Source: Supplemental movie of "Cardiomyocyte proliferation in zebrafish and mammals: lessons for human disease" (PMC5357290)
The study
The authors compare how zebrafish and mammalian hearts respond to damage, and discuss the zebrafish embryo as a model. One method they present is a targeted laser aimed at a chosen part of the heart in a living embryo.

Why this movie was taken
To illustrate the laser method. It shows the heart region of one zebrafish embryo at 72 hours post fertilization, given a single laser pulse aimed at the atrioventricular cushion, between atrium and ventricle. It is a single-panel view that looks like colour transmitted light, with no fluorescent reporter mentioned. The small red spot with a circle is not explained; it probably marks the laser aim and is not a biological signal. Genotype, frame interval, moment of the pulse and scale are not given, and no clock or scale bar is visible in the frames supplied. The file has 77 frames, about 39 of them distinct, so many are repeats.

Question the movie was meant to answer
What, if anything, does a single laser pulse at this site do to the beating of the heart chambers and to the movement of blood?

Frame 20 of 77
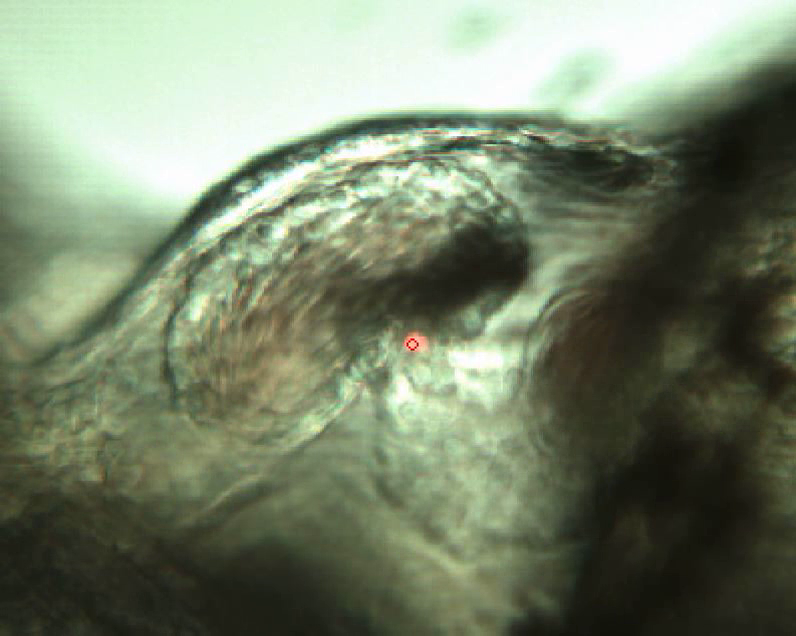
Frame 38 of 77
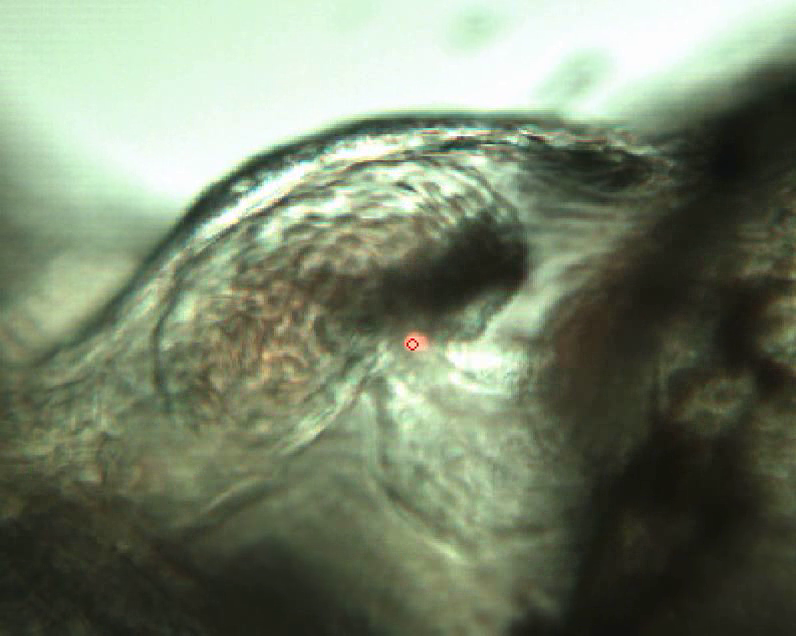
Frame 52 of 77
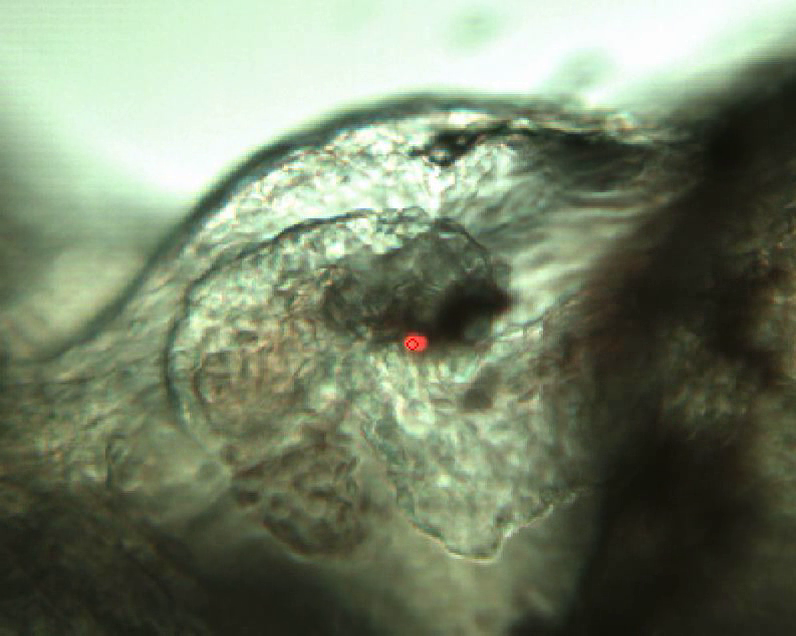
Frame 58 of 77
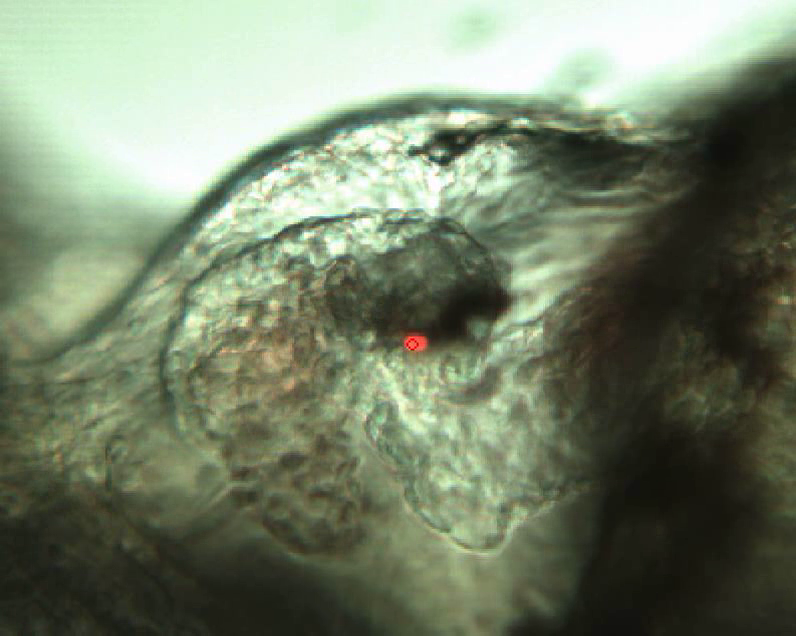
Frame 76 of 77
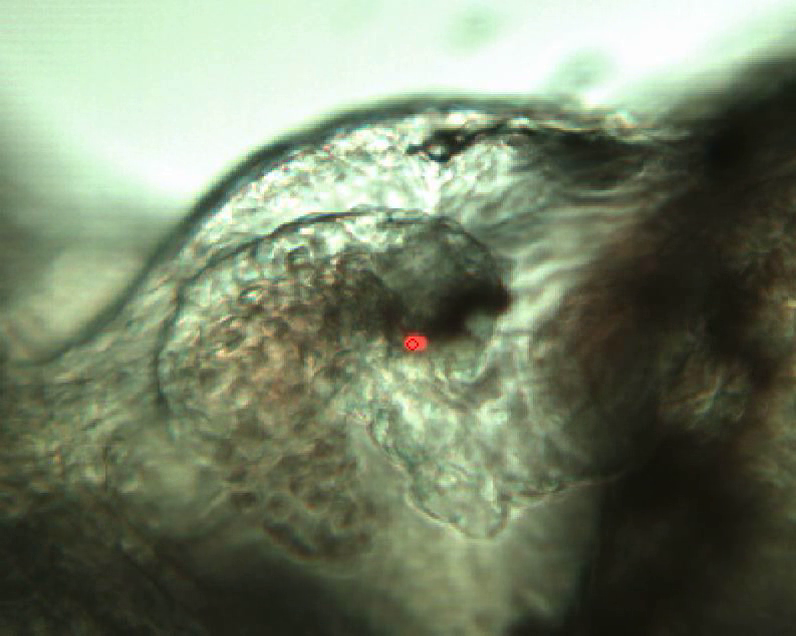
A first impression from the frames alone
Both chambers stop at once after a pulse aimed between them. Frames: until frame 43 the chambers exchange blood reciprocally about every nine frames. From frame 44 neither completes a beat, and the kymograph changes from a repeating pattern to near-flat lines. Established knowledge: pacemaking starts at the venous inflow, so a lesion confined to the canal should block the ventricle but leave the atrium beating. Inference: the effect reached beyond the canal, through spreading calcium or depolarisation, mechanical shock to the pacemaker, or loss of filling that makes atrial beats too small to see. The record lasts under four earlier beat intervals, so it may only show a transient pause.

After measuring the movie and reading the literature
Laser shot stops both chambers, at least briefly
In one fish embryo, a laser shot aimed between the two heart chambers stops visible beating in both for the rest of a short clip, while brown cells appear outside the heart, which fits the brief heart stoppage already reported after this kind of injury.

What cannot be tested comes first: there is one embryo, one pulse, no second movie, no control pulse, no calcium or voltage signal, no frame rate and no later footage. Cause and duration of the stop are therefore open.

The stop itself is real. Until frame 43 atrium and ventricle fill in alternation, one beat about every 9.3 file frames. At frame 44 the aiming spot brightens, the picture changes more than at any other step, and the alternation ends. In both of the two visible chambers the signal at the old beat rate drops about 25-fold. A search over other rates leaves an atrial residue close to the flicker of the empty background. To learn what could have been missed, I shrank the atrium artificially by 5% in single images after the pulse; this stood out clearly, and nothing like it occurs in the real images from frame 54 on. Twitches of 1-2%, one aborted twitch in the disturbed frames 44-50, or beats slower than the clip would escape. Some measures are not perfectly still: ventricle and inflow keep a small slow movement above flicker. The atrium draws in and pales while the ventricle slowly reddens.

The damage was not confined to the canal. The heart outline and body wall shift apart, a dark mark appears on the wall, and a brown smear outside the chambers at frame 44 is resolved as cells at frame 46, probably leaked blood. So the reader's inference that the effect reached beyond the canal is supported, but the argument that a clean canal lesion should spare the atrium has little force here. Mechanical shock, heat and spreading depolarisation cannot be told apart.

The nearest paper I opened, from the same laboratory, aimed one pulse at the mid-ventricle and reported a 2-4 second pause, slow beating, slight pericardial bleeding and recovery in two to three minutes, calling it cardiac arrest. If this embryo beat at two or so beats per second, an assumption, the clip ends within such a pause. The source legend reports instantaneous ventricular cessation and recovery of rhythm within minutes; no figure or supplementary page plots it. The legend's flow reversal is not evident in this clip. What remains new is a small detail: in one embryo, atrial motion also falls below a 5% limit.

Verdict: a true observation and an expected injury pause, likely temporary. A backward electrical wave from canal to pacemaker stays possible at about 8%. Fast calcium imaging with pulses to non-cardiac tissue would decide it.

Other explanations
1. Spreading depolarisation or calcium overload reaching the inflow pacemaker. For: both chambers within one distinct image; the atrium ends at its emptied brightness. Against: no reporter; cannot be separated from stunning. About 35% as contributor, not exclusive. 
2. Canal lesion blocks the ventricle while the atrium beats unseen. Against: 5% atrial shrinkage would have been detected and none was. Twitches of 1-2%, or a rate slower than the clip, are not excluded. About 10%. 
3. Reflex or vagal pause. Against: visible displacement and leaked cells. About 5%; untested. 
4. Cut or frozen footage. Against: fixed background spots and lower-left tissue within 0.5 px, 17 differing images after the pulse, and a blurred brown smear in 44 that becomes cells in 46. A cut of unknown length between 43 and 44 is not excluded. About 5%. 
5. Light absorption by the dark body beside the aim widens damage. For: marker at its edge. Untested.

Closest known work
PMC3819623 (opened), nearest: same laboratory, stage and type of laser injury. One mid-ventricle pulse gives a 2-4 s pause, bradycardia, slight pericardial bleeding and recovery in 2-3 min, called cardiac arrest; ungated pulses sometimes gave regurgitation and prolonged conduction block. Same: instant arrest and bleeding. Differs: aim, and atrium not scored. Left as new: only that, in 1 embryo, atrial motion also falls below a 5% detection limit after a canal-aimed pulse. 
PMC4696495 (opened, passages only): ventricular laser injury lowers ejection fraction at 2 h, recovered by 24 h; the passages read give no acute atrial result. 
PMC6831700 and PMC8558220 (not opened; listings): slow chemogenetic valve ablation with more retrograde flow, and the AV canal as secondary pacemaker; neither abstract reports an acute canal laser pulse.

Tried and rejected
Stage shift: rejected, fixed structures within 0.5 px; length of the 43->44 interval remains unknown. Hidden beats at the former rate or any period of 2-8 images: none in the atrium above flicker, with a measured 5% detection limit. Vein reversal as redder inflow: not found, though redness cannot give flow direction. Right-hand tissue shift of about 10 px: a real local movement, not a stage shift, and not rhythmic beyond flicker in brightness. First red-marker box missed the marker; only the whole-frame count is used. Optical flow across 42->44 is outside its reliable range and unused; the background box used for flow includes bright sky, so its values are a noise estimate only. Searches for a canal laser lesion with the atrium scored, or pacemaker ablation in zebrafish: no match.

